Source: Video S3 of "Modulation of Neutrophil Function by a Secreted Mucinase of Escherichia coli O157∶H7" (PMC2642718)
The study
The authors treat human neutrophils with StcE, a secreted zinc metalloprotease of Escherichia coli O157:H7 that cuts mucin-type glycoproteins, or with control proteins, and test several neutrophil functions, including adhesion and movement.

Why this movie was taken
It is one of a set of six comparing human serum albumin (control), StcE and E435D, a StcE point mutant without protease activity, each with or without interleukin-8. This one is E435D without interleukin-8. Primary neutrophils from human blood were plated on a fibrinogen-coated dish with the protein (12.5 µg/mL in the legend; 8.33 µg/mL in the methods) for 30 min at 37°C, then filmed. Single panel, grey-scale phase contrast, 20× objective, no fluorescent marker. No chemoattractant gradient is applied, so any movement is non-directional. 41 frames, one every 15 s, over 10 min. No clock or scale bar is visible in the frames supplied.

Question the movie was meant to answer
How do neutrophils exposed to the protease-inactive protein behave on fibrinogen over 10 min, in shape, attachment and movement?

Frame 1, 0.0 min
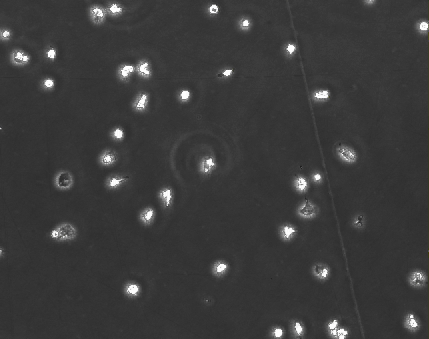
These are human neutrophils settled on fibrinogen, a ligand for their β2 integrins, chiefly Mac-1 (αMβ2). In neutrophils generally, engaged integrins anchor the cell while actin polymerisation pushes out a thin lamellipod. Myosin II contraction retracts the rear, or uropod, and integrins must release there for the cell to crawl. Mucin-type glycoproteins such as CD43 form a bulky, negatively charged coat that can hinder close contact and is often concentrated at the uropod. StcE can cut such proteins; E435D cannot. An inactive StcE point mutant still binds mucin-domain glycoproteins (PMC9209528), so this movie probably removes proteolysis but not binding to the cell surface. With no IL-8 and no gradient, any crawling should reflect basal or adhesion-triggered activation and have no common direction.

After 30 min of exposure, the population is mixed. Many cells are compact and strongly refractile, so they remain thick; how firmly they are attached cannot be read from shape. Others have broken symmetry: two, at left centre and upper centre, draw out into narrow processes, which could be uropods, retraction fibres or early protrusions, and several are wedge-shaped or elongated. A few have flattened into broad, greyer, granular discs, which suggests firm spreading. Most cells stand alone, with only a few touching pairs or small groups, so there is no extensive aggregation. One frame cannot show which cells are moving; the polarised shapes only suggest it.

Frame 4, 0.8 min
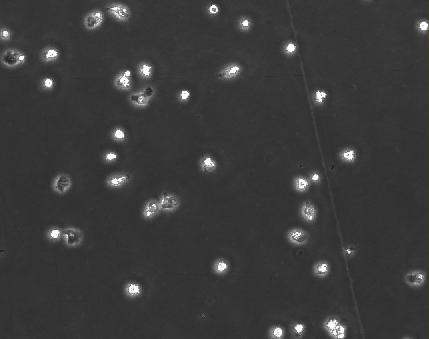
The neutrophils are remodelling actively without proteolysis by the protein, but in different ways from cell to cell. Several thin out against the fibrinogen within 45 s, turning from bright, thick bodies into broader, greyer ones. One beside the upper-left pair puts out a dark lobe, probably an actin-driven lamellipod held by Mac-1. The two tailed cells differ. At upper centre, the body advances and enlarges ahead of a tail tip that stays put, which supports a uropod or retraction fibre still attached there. At left centre, the body instead spreads along its narrow process and fills it, so that process was probably a protrusion or a former rear now becoming the front.

Other cells do the reverse. Two flattened ones draw back into compact, bright bodies, so spreading is reversible, probably through myosin contraction and adhesion turnover. Movers shift by roughly a cell length or less, in differing directions, as expected without a gradient. Many round cells stay in place. One apparent large cell near the left edge resolves into a compact and a flat cell, most likely overlapping neighbours. A small, dim body travels farther and is probably drifting, not crawling.

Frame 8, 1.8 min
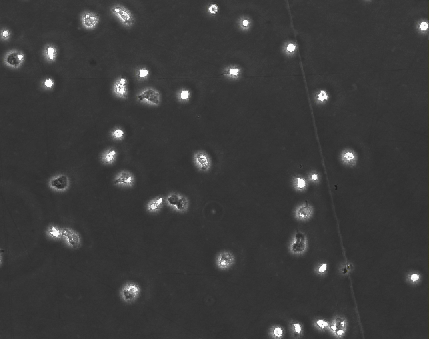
Some neutrophils now complete crawling steps, so the polarised shapes do drive movement, without a working protease. The cell that had put out a dark lobe empties its bright body into it within about 30 s and becomes a fan with a narrowed rear. This supports the lobe being an attached lamellipod, probably followed by myosin-driven rear contraction and integrin release. In the central pair, the flatter cell keeps advancing and its brighter neighbour shifts the same way, without showing that one pulls the other. At the lower edge, a cluster sends out a lobe and then separates into two cells, most likely one neighbour crawling off, since mature neutrophils do not divide.

Spreading remains reversible: one cell rounds up, then flattens again within about 30 s. The upper-centre tailed cell contracts but keeps a thin tail, and the flat cell near the right edge becomes compact. Many round, bright cells hardly move, so activation stays uneven, with no shared direction.

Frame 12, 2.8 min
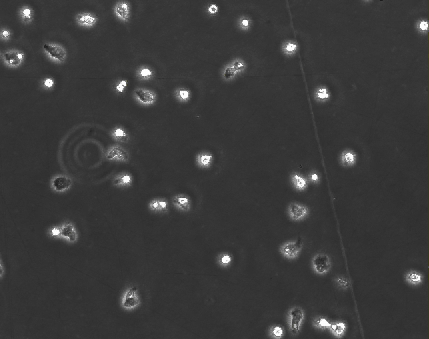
The neutrophils switch between thick and spread states within 15 to 60 s, so a compact body does not mean a cell is permanently inactive. At the upper left, a bright round cell flattens into a disc, then becomes a wedge with one narrow end, all within about a minute. Spreading therefore preceded polarity here, probably as Mac-1 adhesion stabilised actin protrusion before one side became the rear. Below the right-hand column, another compact cell becomes a dark, flat disc in about 15 s.

Retraction continues in parallel: two spread cells near the centre and lower centre draw in almost on the spot, probably by contraction outpacing adhesion. One cell stays tethered by a thin tail while its body rounds up. Crawling also persists: a fan-shaped cell on the right moves about a third of its length away from its trailing tip, and a compact cell enters at the upper left. The central pair now parts, arguing against firm cell–cell adhesion. Directions still differ, and several round cells barely move.

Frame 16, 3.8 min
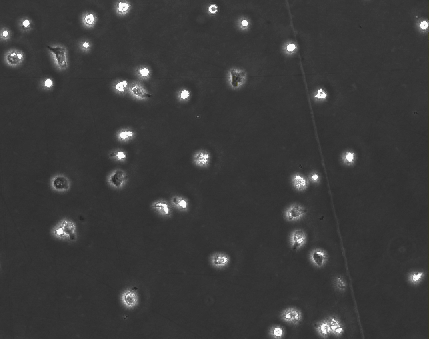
Each neutrophil appears to run its own spread–contract cycle. In the vertical trio at left centre, the flat middle cell draws in to a compact body while the one below empties into a dark, spread form. Opposite changes this close together argue against a shared cue or focus drift, and suggest that actin protrusion and myosin contraction are balanced within each cell.

Crawling persists, and one cell swaps its ends. In the right-hand column, the cell that had been leaving a trailing tip turns back: within about 45 s it shifts its body half a cell length into that tip, while a dark tail forms at the opposite end. The former rear has thus become the front, so some rear adhesion or actin there can probably seed a new lamellipod. The upper-left wedge, by contrast, moves away from its thin point, which stays put, so that point is probably an adherent rear. Another cell, near the trio, crawls up to a neighbour, trailing a fine tail.

Two touching pairs pull together, and the central pair closes up again, so its parting was temporary; its contacts may be chance. A small round cell appears abruptly at upper left, most likely settling from suspension. Several round cells remain in place.

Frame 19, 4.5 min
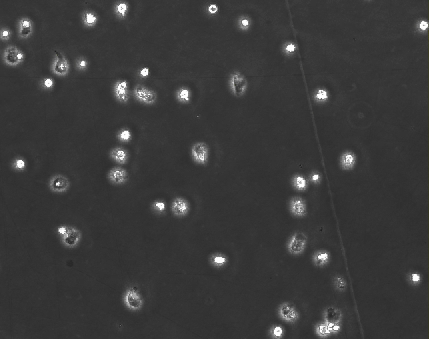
The neutrophils keep crawling while individual cells switch phase. The upper-left wedge draws its broad rear into a thin tail as the body gathers at the opposite end, and the tail tip now also moves forward, so the once-fixed rear adhesion is probably beginning to release. Elsewhere, a compact cell near the upper-left edge extends a dark lobe, probably a lamellipod, as does one in the lower-right cluster.

The trio reverses its earlier states: the middle cell flattens while the lowest thickens, supporting independent spread–contract cycles. The central pair separates again, one cell contracting as the other spreads. Above the trio, the cell that had crawled up to its neighbour shifts back toward its former tail, so polarity is not persistent; elastic recoil is an alternative.

A cell near the left edge comes into focus while moving much faster than the crawlers, so it is settling from suspension. The recently settled upper-left cell moves about a cell length while staying round, probably drifting before firm attachment.

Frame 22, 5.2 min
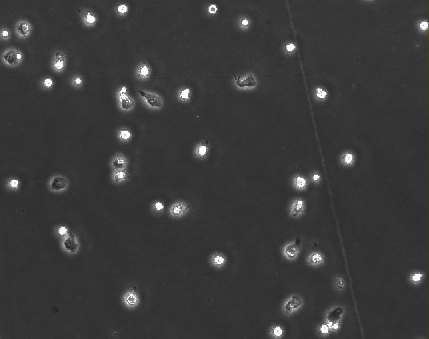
Several neutrophils convert spreading into crawling, again with no working protease. Of the two cells above the trio, the right-hand one changes from a granular oval to a wedge whose body advances while its thin tip lags, as expected of an adherent rear. Its left neighbour empties into a broad front, leaving a bright knob, probably the rear still to be drawn in. An upper-centre cell also moves off from a fine tail. The right-column cell that turned round by 3.8 min has turned again and is leaving the end it had just filled, so it shuttles along one axis more than it travels.

The upper-left wedge instead resorbs its tail and thickens with hardly any advance, so contraction does not always yield a step. The spread cell near the centre also rounds up, while the trio's middle cell flattens and moves against the lowest.

The recently settled upper-left cell and the round left-edge cell travel about a cell length or more, both downward and slightly left. Their shared course without visible protrusions suggests passive drift by fluid, with little adhesion yet, rather than directed migration.

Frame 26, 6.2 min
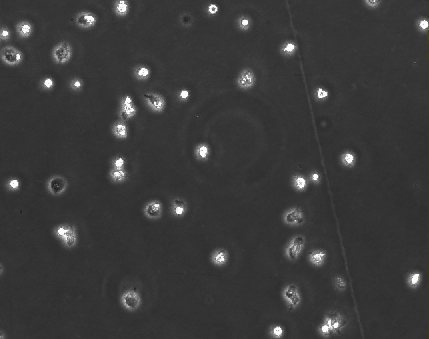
The neutrophils now show the rear half of the crawling cycle, still without a working protease. Above the trio, the left cell's bright knob follows its body by about half a cell length, which supports it being the rear, while a dark lobe, probably a lamellipod, appears at the opposite end. In its wedge-shaped neighbour, the thin tail tip also creeps after a thickening body, as expected if contraction pulls and rear Mac-1 adhesions slip or turn over. The upper-centre cell tapers to a thin tail, then resorbs it and rounds up with almost no net advance, so having a tail does not guarantee a step.

The central pair swaps states: the compact cell flattens while its spread partner contracts, again favouring cell-by-cell control. Polarity is also being reversed. At upper left, the former wedge spreads back toward its old tail end, becoming a broad disc about half a cell length away. In the right column, two cells travel in opposite directions, and the shuttling cell between them elongates back along its dark tail, its second return stroke. Many round cells barely shift, so activation remains uneven.

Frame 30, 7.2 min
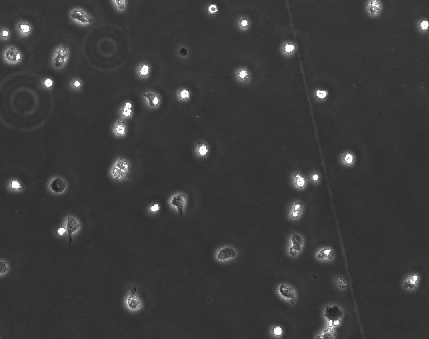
Two neutrophils complete crawling steps, again with no working protease. In the central pair, the right-hand cell enlarges its dark lobe while its bright body empties forward over about a minute. It ends as a fan with a tail at its former position, as expected of an attached lamellipod followed by rear contraction. Its partner shrinks to a small, bright body, so the two have swapped states again, which favours cell-by-cell control. At lower left, a spread cell climbs past its round, stationary neighbour, trailing a thin tail, so contact does not hold it back.

Movement elsewhere cancels itself out. In the right column, the shuttling cell fills its former tail end within about 30 s, leaves a dark tail at the other end, then starts back, while the cell above it also reverses. Above the trio, the left cell's dark lobe disappears without an advance, probably because its adhesions failed to stabilise. In the lower-right cluster, one cell flattens abruptly into a dark disc, mostly within 15 s. The trio's lower two cells now share one granular outline, more likely overlap than fusion. Many round cells stay put.

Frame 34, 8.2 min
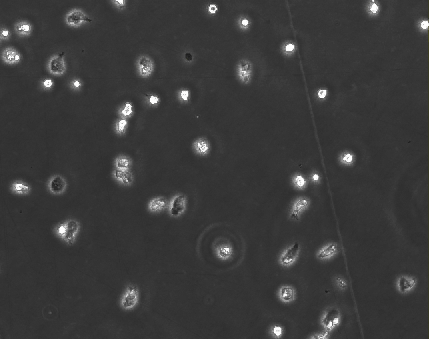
The neutrophils keep shifting between spreading, contracting and crawling, with the protease still inactive. In the right column, one cell moves down and left from a dark tail while the one above moves up and right from its own. Each had travelled the other way at about 6 min, so polarity is set cell by cell and soon reverses. Two upper-left cells also thin out and advance away from narrow tails, which are probably adherent rears; one is the former wedge, now returning close to where it stood at 4.5 min.

Other cells change shape with little travel. Above the trio, the flat part of the wedge collapses into its bright body within 15 s, leaving a thin tail, as expected of fast actomyosin contraction. Two compact upper-centre cells later flatten into ovals, mostly within 30 s. In the central pair, the compact cell spreads while its partner resorbs its tail, and they touch again.

The trio's lower cells separate across a bright boundary, ruling against fusion. At lower left, the cell that climbed past its neighbour gathers back toward its tail, so that step did not persist. Several round cells remain put.

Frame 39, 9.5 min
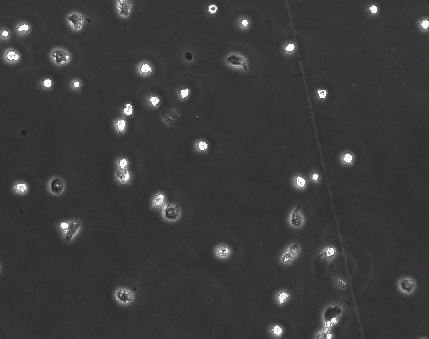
At least one neutrophil completes a crawling step, while many others pull in, again with no working protease. The lower of the two upper-centre cells turns from an oval into a dark front with a tapering rear. Its centre moves about half its own length, first up and then left, and it ends as a crescent. A front that bends while its rear follows suggests lamellipod steering without a gradient.

Its upper-centre partner, the central cell, the trio's middle cell and one low in the right column all thicken into compact bodies, probably by contraction outpacing adhesion.

Polarity is short-lived: in the right column, one cell moves back down past its former tail, and the one below first draws away from its tail, then re-extends along it, a third return stroke. The strokes recur about every 3 min along nearly the same axis, so this cell has an alternating front with little net travel. The former upper-left wedge likewise spreads back toward the narrow end it had been leaving.

The central pair slides past one another in contact. A faint body near the upper centre appears abruptly, probably suspended and out of focus. Several round cells stay put.

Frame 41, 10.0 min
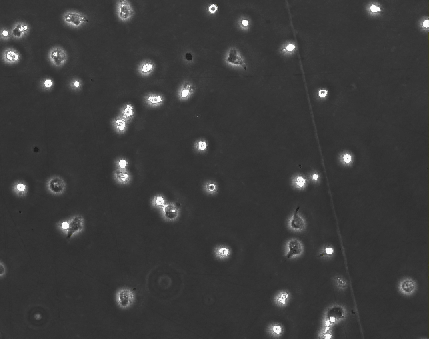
The neutrophils are still converting spreading into short crawling steps as the movie ends, with no working protease. The upper-centre crescent broadens into a wedge whose front swings from leftward to upward while a thin dark tip lags, probably an adherent rear. In the right column, two cells gather toward each other from tails pointing opposite ways. Both had earlier moved the other way, so each has reversed its polarity again. At lower left, the flat cell draws away from a tail beside its stationary round neighbour.

Contraction remains reversible: of the two compact cells nearest the faint body, one flattens on one side within about 15 s and the other lengthens. The faint body was probably suspended: a small round cell appears below, coming into focus and slowing, as expected of settling.

Over 10 min, then, cells given E435D attach, spread, contract and crawl without shared direction or extensive aggregation, while several stay round. Many steps are undone by reversal, so most cells followed throughout end within about half a spread cell's length of where they began. Whether E435D itself changes this needs the albumin and StcE movies.

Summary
Neutrophils bind fibrinogen mainly through Mac-1. Actin protrusion spreads them, myosin contraction pulls them in, and rear adhesions must release for a step. This movie shows shape and position; the molecular roles come from other work. After 30 min with E435D, the population is mixed at 0.0 min: compact refractile cells, flat discs and a few polarised cells. From 0.8 min, cells flatten and round up again, some changing within 15–30 s. Neighbours often change oppositely (3.8–6.2 min), which favours control within each cell over a shared cue. Crawling steps appear by 1.8 min, when a cell empties into its dark lobe, and recur at 5.2, 7.2 and 9.5–10.0 min, typically with a broad front and lagging tail. Many steps are undone: tails are resorbed without advance (5.2–6.2 min), and former rears become fronts. One right-column cell turns round repeatedly (3.8, 5.2, 6.2, 7.2, 9.5 min), and the cell above it and one at upper left also move back and forth. Movement is therefore active but mostly local. New cells settle from suspension, while several round cells hardly move throughout. Contacts form and part without extensive aggregation.

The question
With E435D and no IL-8, neutrophils stay heterogeneous: many attach, spread and contract reversibly, and some crawl, while others stay compact and in place. Moves have no common direction. Among 25 cells followed for nearly the whole movie, the median net shift is about half a spread cell's length, and only three end much farther away. The 0.0 and 2.8 min frames show spreading and contraction; 5.2, 7.2 and 10.0 min show fans, wedges and tails. The movie answers the question clearly for shape and movement, but only partly for attachment, because phase contrast does not measure adhesion strength.

The companion movies add a cautious comparison. Over 2 min, typical displacement here matches the StcE movie (about 3.5 pixels in both, with nearly half the cells shifting under 3), whereas the albumin cells move about 23. Many albumin cells travel on smooth, parallel paths, so much of that is probably fluid carrying loosely attached cells, not faster crawling. Cells given E435D thus stay in place like those given StcE, though fewer are elongated. If this holds, protease activity is not needed for retention; binding to surface mucins, which an inactive StcE point mutant keeps (PMC9209528), is one possible reason. One movie per condition, with different flow, cannot settle it. With IL-8, E435D cells shift about twice as far, so they can still be stimulated to move.

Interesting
1. Three cells, two in the right column and one at upper left, shuttle along one axis and reverse about every 3–3.5 min, with little net travel, and the two column neighbours are out of step. This may reflect a cell-intrinsic cycle in which the retained rear becomes the next front; I am confident of the reversals, less of a true rhythm, since only two to three cycles are seen. Test by longer tracking with actin and Rho-activity reporters, with and without Rho-kinase inhibition or integrin blockade.

2. At lower left, a flat cell moves below, above and beside a compact neighbour but remains in or near contact at 0.0, 2.8, 5.2, 7.2 and 10.0 min. It may be adhering to, or inspecting, a dying cell; low confidence, since chance is possible from one pair. Test with annexin V, blocking antibodies and contact times compared with random encounters.

3. Several round cells hardly move for 10 min while newly settled cells drift past, so they are probably attached despite being thick. One flat, dark-centred disc at left keeps its shape and creeps less than half its width. Immobility may therefore arise from inactivity or from firm, unpolarised spreading; moderate confidence. Test with interference reflection microscopy, active-Mac-1 and viability staining, and gentle flow.

